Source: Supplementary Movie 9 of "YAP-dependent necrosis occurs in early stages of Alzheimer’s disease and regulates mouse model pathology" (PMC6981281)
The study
The authors examine neurons in Alzheimer's mouse models, patient brain tissue and cultured human neurons carrying an Alzheimer's mutation, looking at the endoplasmic reticulum (ER), amyloid beta (Aβ) inside cells, the protein YAP and cell survival. They also test two treatments, S1P and a virus carrying YAPdeltaC.

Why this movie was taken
It belongs to a live-imaging set comparing normal, heterozygous and homozygous mutant neurons, with and without treatment. This one shows neurons derived from human iPS cells, genome-edited to be homozygous for APP KM670/671NL, listed as "before treatment" (no S1P or YAPdeltaC). Red: ER-Tracker, staining the ER. Green: BTA1, staining intracellular Aβ. Overlap looks yellow. The colours lie over a grey image of the cells, which the legend does not describe. Single panel. The methods give one image every 30 min for 48 h with a ×60 objective; the file has 33 frames, with no printed clock or scale bar, so its exact time span is unsure.

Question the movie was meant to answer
How do the ER signal, the Aβ signal and the shape of untreated homozygous mutant neurons behave over time?

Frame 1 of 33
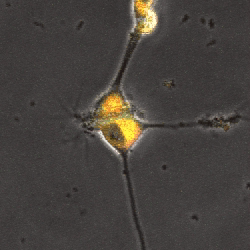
The neurons here carry the APP KM670/671NL ("Swedish") mutation on both alleles. APP is made in the ER and moves through the Golgi to endosomes, where β-secretase cuts it. In other work this mutation, at the β-secretase site, raises total Aβ output four- to sevenfold (PMC10234039). The ER also folds proteins, stores calcium and supplies membrane, so a neuron with a disturbed ER may lose control of its volume and survival. The experiment follows ER-Tracker, BTA1 and cell shape in untreated neurons to see whether Aβ accumulation, ER change and cell damage go together.

At the start, the central neuron looks intact: its angular soma is anchored by slender, continuous neurites, probably under tension, with no obvious balloon at its surface. ER-Tracker and BTA1 overlap strongly in the cytoplasm beside a dark oval that is probably the nucleus, suggesting that Aβ already lies in or near the ER, though this resolution cannot place it inside the lumen. In the paper's matching movie of normal neurons, strong ER-Tracker comes with almost no BTA1 signal, so bleed-through probably adds little if the display settings match. A second labelled mass toward the upper neurite is either another part of this cytoplasm or a closely apposed cell. The upper neurite reaches a rounded, strongly labelled neighbour, possibly less well attached. Granular material clings to the soma and side neurite, perhaps debris from earlier losses.

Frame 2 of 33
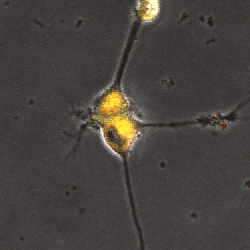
The central soma is starting to round up while its neurites hold, so the balance between cortical contraction, volume and adhesion is shifting without the cell having lost its anchorage. Its angular outline has become more convex toward the lower neurite, and a small refractile bead sits at its edge below the side neurite, possibly an early bleb or only clinging debris. The presumed nucleus appears narrower and more oblique, probably because the surrounding cytoplasm has rearranged.

The second labelled mass is now compact and separated by a clearer cleft, favouring a closely apposed second cell. ER-Tracker and BTA1 look stronger together there, but a cell rounding into a thicker shape would brighten both, so this does not establish new Aβ accumulation.

The rounded neighbour has moved away along the intact upper neurite. Opposite the side neurite, the fine processes have reorganised, with one now reaching obliquely downward, so the cytoskeleton remains active.

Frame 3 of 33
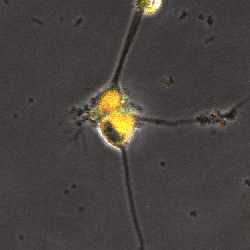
The central soma keeps rounding and draws its lower pole up toward the apposed cell. Its tapered base has shortened into a smooth dome while the lower neurite stays attached, which fits cortical contraction against a remaining anchor. The side neurite now bows rather than running straight, so it probably carries less tension, and the oblique fine process has mostly withdrawn, leaving faint remnants.

The dark oval has become broader and more sharply excluded from ER-Tracker and BTA1, with both signals still concentrated beside it and a thin labelled rim now closed around it. Because the nuclear envelope is continuous with the ER, such a rim favours a nucleus coming into clearer view as cytoplasm shifts, but a fluid-filled space cannot be ruled out.

The apposed cell's combined signal holds about level, so nothing here yet makes a case for rapid Aβ accumulation. Paler material between the cells carries relatively more BTA1, possibly thin cytoplasm or debris. The small bead at the soma's edge did not grow, arguing against an expanding bleb.

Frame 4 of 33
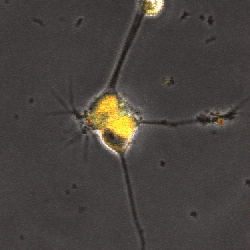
The central soma has partly reversed its rounding, so the earlier contraction looks more like a reversible shape fluctuation than a commitment to collapse. Its lower pole again tapers into the lower neurite, and the soma has shifted that way while the side neurite has straightened, which fits renewed pull through anchored processes.

Opposite the side neurite, fine processes now radiate like a fan from the granular patch. They resemble filopodia built by actin polymerization, so some of what I called debris there may belong to a short, living process. Extension like this suggests the cell still has energy and working adhesion.

The apposed cell has pressed closer, blurring the cleft. Summed over both cells, BTA1 has crept up by about a sixth since the start and ER-Tracker by less than a tenth. That could be a little more detectable Aβ, but thicker, overlapping cell bodies would also brighten both markers, and four frames are too few to call a trend. The dark oval is shorter and contains a darker spot, perhaps a nucleolus, which favours a nucleus over a fluid-filled space. No ballooning is visible.

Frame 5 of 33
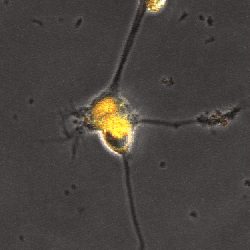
The lower, nucleus-bearing soma is rounding again, so the taper seen last time was brief. Its lower pole is a smooth dome with a stronger phase halo along the flank near the side neurite, which fits a thicker, less spread body, though the lower neurite still holds. The soma has pulled away from the side neurite's base, leaving thin granular cytoplasm there. That suggests a correction: the upper and side neurites may belong to the flatter apposed cell, with the rounder soma resting against it.

ER-Tracker and BTA1 remain concentrated together and now bulge against the dark oval, making it cup-shaped. Crowded cytoplasm indenting a nucleus would look like this, but so would labelled material lying over it. The apposed cell's signal has shifted toward ER-Tracker, without a sustained Aβ trend.

The fan of fine processes has partly collapsed into a thin sheet with a few bent remnants, probably through actin turnover. No balloon is evident.

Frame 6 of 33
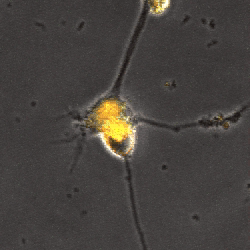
The flatter apposed cell seems to be re-spreading while the rounder, nucleus-bearing soma holds its compact form. Cytoplasm that was thin and granular near the side neurite now sits within a smoother, tent-shaped outline, and the upper neurite broadens into a clean cone where it joins. This continuity supports assigning the upper neurite to the flatter cell. Its ER-Tracker and BTA1 signals fill a broader area and have brightened together, so redistributed cytoplasm explains the change as well as new Aβ would.

The fan of fine processes has extended again, one reaching well downward, which fits repeated actin-driven probing and means the previous collapse was not lasting withdrawal. The side neurite bends more sharply at its small swelling, probably because its base shifted while that point stayed attached to the substrate.

In the rounder soma, the labelled material still indents the dark oval and a bright halo persists. A paler zone now flanks the oval beside the side neurite, perhaps thinner cytoplasm or a phase effect; the cell outline shows no matching bulge, so ballooning remains unsupported.

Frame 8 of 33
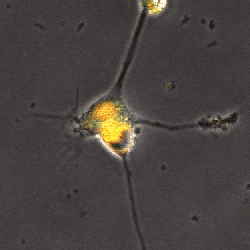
The flatter cell redirects its actin-driven probing: the downward fan shrinks to short remnants, then a long process reaches outward opposite the side neurite with a fine, filopodium-like spike beside it. Growth this quick implies that local polymerization and adhesion still work. The side neurite fares less well, because its segment beyond the granular cluster thins until it is barely visible, probably through local retraction or loss of attachment.

The rounder soma tapers again toward the lower neurite, another reversal of its rounding. Its dense ER-Tracker and BTA1 material has spread over the dark oval, leaving a crescent, so labelled cytoplasm is probably sliding across or pressing into the nucleus. The pale zone on its flank persists without bulging outward, so there is still no clear balloon.

BTA1 looks relatively stronger at the flatter cell's margin, but a detached particle shifts the same way, so channel balance or alignment could explain this without new Aβ.

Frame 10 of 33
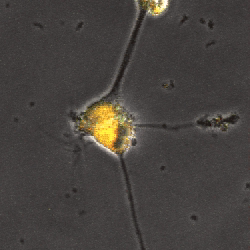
The flatter cell gives up its latest probe. The long outward process and its spike retract almost at once, while the fine downward processes briefly extend again and then break into bent remnants. Outgrowth this short-lived probably means actin assembled without forming stable adhesions. The side neurite also becomes thinner and straighter while still reaching its granular cluster, which fits tension along a slender shaft, possibly with loss of cytoplasm from it.

In the rounder soma, ER-Tracker and BTA1 gather together into a mass away from the side neurite, and the dark oval lengthens beside it, so cytoplasm and probable nucleus are changing places. The pale flank narrows and gains speckled signal from both markers. That reversal argues against it being an early balloon and favours thin cytoplasm or phase halo.

The two cells' labelled areas now merge with little cleft, so the larger continuous signal probably reflects closer overlap more than new Aβ. The upper and lower neurites still hold.

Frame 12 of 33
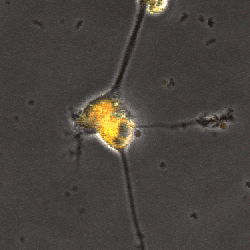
The flatter cell is turning its diffuse probing into one sturdier process, probably as actin-rich filaments bundle and find firmer adhesion. The faint fan first gathers into a single slanting strand, then a darker, straighter one with short side spurs. Along the side neurite the swelling now lies nearer the granular cluster, and a bead on the lower neurite appears farther from the soma. Both could be cargo-filled varicosities moving outward, though new swellings or attached debris are possible.

The rounder soma shortens and domes again above its lower neurite. Its dark oval becomes compact, then narrows, with another dark patch near the lower pole, so labelled cytoplasm is still shifting around the probable nucleus. The pale flank has widened again but stays within a smooth outline, giving no clear balloon. The edge bead now sits apart from the soma, favouring debris over a bleb.

A notch again separates the cells' labelled masses. The flatter cell is relatively richer in ER-Tracker, while BTA1 stands out in the granular strip between them, without a clear overall Aβ increase.

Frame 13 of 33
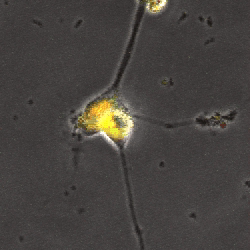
The rounder soma draws its body up against the flatter cell, and both slender neurites lose substance at the same moment. Its labelled cytoplasm withdraws from the lower pole, leaving a narrow, nearly unlabelled cone flanked by strong phase halos, as expected if contraction thickens the body against a fixed anchor. The lower neurite, evenly dark until now, loses up to a third of its phase contrast, and the side neurite's first stretch from the soma becomes almost invisible. Cytoplasm draining back into the soma or early cytoskeletal failure could explain this thinning.

ER-Tracker and BTA1 curve around the smaller dark oval, still fitting a nucleus surrounded by cytoplasm. The pale flank has become a broader, bright rim, but its smooth outline could reflect rounding or halo and does not establish a balloon. The side neurite's swelling lies nearer the soma again, which weakens my reading of steady outward cargo transport, and the slanting process has faded to blurred remnants, so it was not firmly stabilised as I suggested.

BTA1 looks relatively stronger in both cells, but mainly because their summed ER-Tracker drops by about an eighth while total BTA1 stays nearly level and gathers into a brighter core. The rounded neighbour hardly changes balance, so a channel shift is a poor explanation; nor does this show new Aβ.

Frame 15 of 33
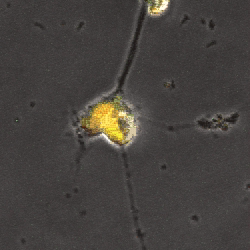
The rounder soma completes its contraction: the cone it kept toward the lower neurite is pulled into the body first, and the soma then stays domed. The lower neurite keeps about half the phase contrast it had before the contraction began and meets the soma across a bright halo, with several small beads along a shaft that was smooth before. Local swelling between thinned stretches, from uneven cytoplasm or a failing cytoskeleton, would look like this. The side neurite has nearly vanished between soma and swelling, while a faint strand still joins the swelling to the granular cluster. Both slender processes fail in step with this soma's contraction, so the side neurite may belong to the rounder cell after all.

The pale flank now forms a thick, blunt rim beside the shrunken dark oval. It is the best candidate for a swelling so far, but rounding halo and display saturation could produce it.

The flatter cell keeps its thick upper neurite and regrows a short downward process, so its cytoskeleton remains active. The cells' relative shift toward BTA1 is already easing, because total BTA1 slips back slightly while ER-Tracker holds, so it was brief and marks no lasting Aβ gain.

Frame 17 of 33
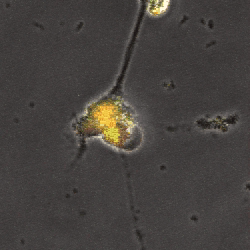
The rounder soma is now losing control of its volume or surface: its flank pushes out a smooth, thin-walled dome, the first convincing balloon in this movie. The pale flank first broadens as the body rounds, then clears and swells past the old outline. Its interior is almost as grey as the medium and nearly free of ER-Tracker and BTA1, so it is probably watery. Fluid could be filling a bleb where membrane has detached from the cortex, or a hugely dilated ER compartment whose dye is diluted; a nucleus displaced to the edge is also possible, since the dark oval is no longer distinct. The thick rim seen earlier was therefore probably a precursor, more than halo alone.

ER-Tracker and BTA1 stay packed beside the dome, and the two cells' totals are each down by nearly a fifth since just before the contraction, so no lasting Aβ rise came before the swelling. The lower neurite fades further, and the side neurite has broken up: its old swelling is left as an isolated dark bead, with a tiny new spot toward the granular cluster. The flatter cell, by contrast, gathers its downward process into a thicker, curved one and keeps its upper neurite, so the damage is selective.

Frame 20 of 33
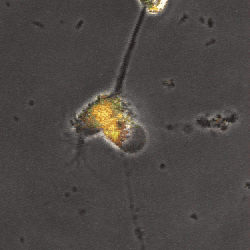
The rounder soma keeps inflating its balloon one-way, from a crescent to most of a circle, while a second, smaller balloon starts on the remnant of the side neurite. There, the tiny spot near the granular cluster grows into a round, dark swelling and then clears into a thin-walled sphere, half again as wide within two frames. Two separate compartments swelling in this way suggest a shared failure of volume control, probably of ion balance, more than one weak patch of soma cortex. In other cells, ordinary blebs expand and retract within minutes as actin rebuilds a cortex under the membrane; persistence across several frames suggests sustained water entry with too little cortex to pull the membrane back. The soma balloon still excludes ER-Tracker and BTA1, so a fluid-filled bleb and a dilated ER compartment with diluted dye both remain possible.

A small dark patch reappears in labelled cytoplasm beside the balloon's base, perhaps a compressed nucleus, which weakens the idea that the balloon is the nucleus. Cytoplasm there looks relatively richer in ER-Tracker, because BTA1 falls further than ER-Tracker as the balloon grows.

The lower neurite is reduced to a faint strand with stationary beads. The flatter cell's downward process first lengthens, then shortens into frayed tips, so its cytoskeleton still remodels, and its upper neurite holds.

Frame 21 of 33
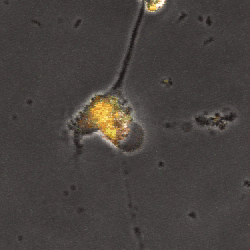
The rounder soma's balloon has almost stopped growing, at least for now, while the side neurite's remnant keeps swelling. The soma balloon keeps nearly the same size and smooth outline, without bursting or being pulled back, so water entry and the resistance of the stretched membrane have probably come closer to balance there. The neurite's sphere is about a fifth wider than one frame ago and still thin-walled, so the drive to swell has not ended everywhere. The soma balloon still largely excludes ER-Tracker and BTA1, and its interior matches the grey of the distant medium, looking darker only against the cell's own halo, which fits a very dilute content.

The dark patch beside the balloon's base persists within labelled cytoplasm, modestly supporting a displaced nucleus. The flatter cell's overlapping signal looks broader and brighter, but detached particles brighten too, so this is not evidence of new Aβ.

The flatter cell pulls its frayed downward tips into a shorter, thicker stump, and its upper neurite bends where it meets a re-spread cone of cytoplasm. It is therefore still remodelling its cytoskeleton beside the stalled balloon.

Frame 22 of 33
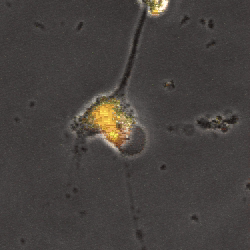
The rounder soma holds its balloon near a plateau: once the slight drift of the whole field is allowed for, the dome has neither clearly grown, burst nor been pulled back. A second frame of near stability supports a temporary balance between water entry and membrane resistance. The lumen still excludes ER-Tracker and BTA1, and the small dark patch persists at the balloon's base, so a displaced nucleus remains plausible. The side neurite's sphere widens only slightly and has turned paler and thin-rimmed, so it too is slowing. The lower neurite can still be traced as a thin, beaded strand, so its earlier fading was not a complete loss.

The flatter cell dismantles its downward stump into faint strands and separate granules, probably by actin disassembly and loss of adhesion, so that thickening was again not stabilised. Its upper neurite still holds, flowing smoothly into the cone of cytoplasm.

ER-Tracker weakens toward the stump's base, leaving the cell margin relatively richer in BTA1. Particles outside the cells do not change colour balance consistently, so thinner cytoplasm or channel misalignment could explain this without new Aβ.

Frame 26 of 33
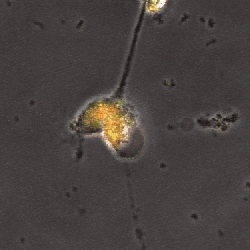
The rounder soma keeps its balloon close to the plateau, lengthening it by only about a tenth toward the lower neurite without bursting or retracting, so membrane resistance and fluid entry still nearly balance. The lumen stays almost free of ER-Tracker and BTA1 and begins to look slightly paler, while a dark patch now persists at its lower pole, possibly displaced cytoplasm or organelles. The side neurite's sphere also holds, growing only slightly and becoming paler, beside a dark bead that stays put. Both balloons therefore slow together, and their fluid may be growing more dilute. The small dark patch at the soma balloon's base has lost definition against bright, pale material, which weakens my identification of it as a displaced nucleus.

The flatter cell rebuilds its downward process as one thick strand, extends it, then draws it into a shorter stalk with a club-like tip. This probably reflects renewed cytoskeletal assembly followed by partial retraction. Its body becomes more domed, and ER-Tracker and BTA1 spread into the formerly granular margin near this process as the dense overlap elsewhere softens. Redistributed cytoplasm explains this without new Aβ. The upper neurite persists, and the lower one remains thin and beaded.

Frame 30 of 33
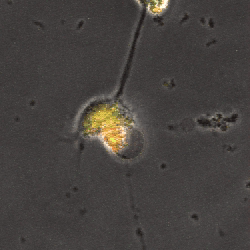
The flatter cell is now rounding up, pulling in its corner beside the downward process while that process keeps remodelling. Its granular corner is drawn first into a smooth outline, then the dark band beneath the body shrinks away, which fits cortical contraction or lost adhesion. Along the outer margin, labelled cytoplasm now sits inside a dark, unlabelled rim. That rim is phase-dense, unlike the watery balloon, so it is more likely ER-poor cytoplasm than a second soma swelling. The club-tipped stalk puts out a fine thread, and a faint side branch appears.

The rounder soma's balloon still neither grows nor bursts. Its lumen now looks paler and the dark patch at its lower pole has thinned, while the side neurite's sphere has also become so pale that its outline is hard to follow. Contents dispersing or leaking would do this in both; a focus change is less likely, since the neurite's dark bead keeps its contrast.

The flatter cell shifts toward BTA1 while the rounder soma stays richer in ER-Tracker. The two cells' total BTA1 has not risen since the rounding began, and ER-Tracker fell more, so this is loss of ER-Tracker signal more than new Aβ.

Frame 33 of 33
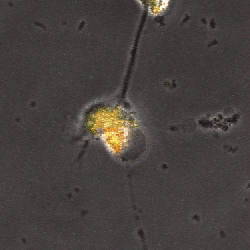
The flatter cell keeps rounding up against its neighbour. Its labelled body becomes more compact, the dark unlabelled rim narrows, and the base of the upper neurite shifts toward the balloon side, as expected if contraction outweighs adhesion at the outer margin. The upper neurite holds but looks slightly uneven, perhaps early beading. The downward process thickens into a straight, oblique rod, though its link to the body is now only faint and granular, so remodelling and weakening attachment are both possible.

This cell's balance moves back toward ER-Tracker, so the BTA1 shift I noted last time was a fluctuation, not the start of Aβ accumulation.

The rounder soma ends with its balloon intact in outline, label-poor and nearly unchanged in size, but its edge has much less phase contrast than when it formed. The side neurite's sphere is also nearly invisible beside its bead. The movie therefore shows two lasting swellings, one on the soma and one on a broken neurite, with no preceding sustained BTA1 rise and no visible rupture; slow leakage into the medium would fit the paling but is not shown. That resembles ballooning degeneration, but by itself proves neither ER origin, death nor a mutation effect.

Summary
These neurons carry two copies of an APP mutation that, in other work, raises Aβ output. A neuron keeps its shape by balancing ion and water flow, cortical tension and adhesion through its neurites. Times assume 30 min per frame, but the true interval is uncertain. Over frames 1–12 (0–5.5 h), the rounder of two apposed cells repeatedly rounded and relaxed, while the flatter cell put out short-lived processes, probably driven by actin. Between frames 12 and 15 (5.5–7 h), the rounder soma contracted into a dome, the lower neurite lost half its phase contrast and beaded, and the side neurite faded near the soma. At frame 17 (8 h), a smooth, label-poor balloon stood out from the soma's flank, probably through water entry where the cortex was weak. It grew until about frame 20 (9.5 h), then lengthened only slightly and stayed without visible rupture to frame 33 (16 h). A second, smaller balloon swelled on the broken side neurite from frames 17–18, doubling its width by frame 22 (10.5 h) before slowing. Both balloons then paled. The flatter cell kept remodelling, then rounded up from about frame 28 (13.5 h).

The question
The movie answers partly. Shape is clearest: the rounder neuron went from anchored and angular (frame 1) to domed with failing neurites (13–15), then ballooned (17–20) and kept the balloon (21–33). ER-Tracker and BTA1 overlapped in the cytoplasm from frame 1. BTA1 crept up by about a sixth over frames 1–4 and fell back at frame 5; its relative rise at frames 13–14 mostly reflected falling ER-Tracker. No sustained BTA1 rise came before swelling. From frame 12 to the plateau, both signals fell by roughly a quarter to a third over the two cells; the partly visible rounded neighbour did not dim in step, so bleaching alone is unlikely, but dye loss, thinning and dilution cannot be separated. The balloons excluded most of both signals. In the matching movie of normal neurons, strong ER-Tracker came with almost no BTA1 and I saw no such balloon, which makes large bleed-through unlikely. Heterozygous neurons showed both BTA1 and balloons, so ballooning is not confined to the homozygous line. One field per genotype still cannot prove ER origin, death or a mutation effect. Related work from one group describes intracellular Aβ trapping YAP in the ER and causing necrosis with extreme ER expansion (PMC8251586); this movie does not report YAP.

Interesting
First, neurites failed as the soma contracted, about four frames before the balloon was clear. This could mean early cytoskeletal loss, or simply cytoplasm drawn back as the cell rounded. I am fairly sure of the order, unsure of cause. Imaging tubulin and calcium together, then stabilising microtubules, would test it.

Second, a neurite fragment that no longer showed a link to a soma ballooned on its own, starting about when the soma balloon did and still widening after that one slowed. In injured sympathetic axons, calcium-rich spheroids grow and then rupture (PMC7508847). Shared ion failure along the same cell is a guess, and which cell owned that neurite is uncertain; a cell-filling label with a calcium sensor would test both.

Third, the balloons stalled and paled rather than bursting or retracting. Fluid entry may have met membrane resistance, with little actin cortex to pull it back, while contents became dilute or leaked. The plateau and paling are clear, the mechanism is not. Labelled actin, a luminal ER protein and osmotic shifts would separate a bleb from dilated ER; a viability dye would show whether the membrane stays sealed.

Fourth, the touching flatter cell did not balloon and kept probing. Cells of one genotype may differ in vulnerability, or this one may lag, since it later rounded. Confidence is low with two cells; tracking many neurons for longer, with cell-type markers, would test it.

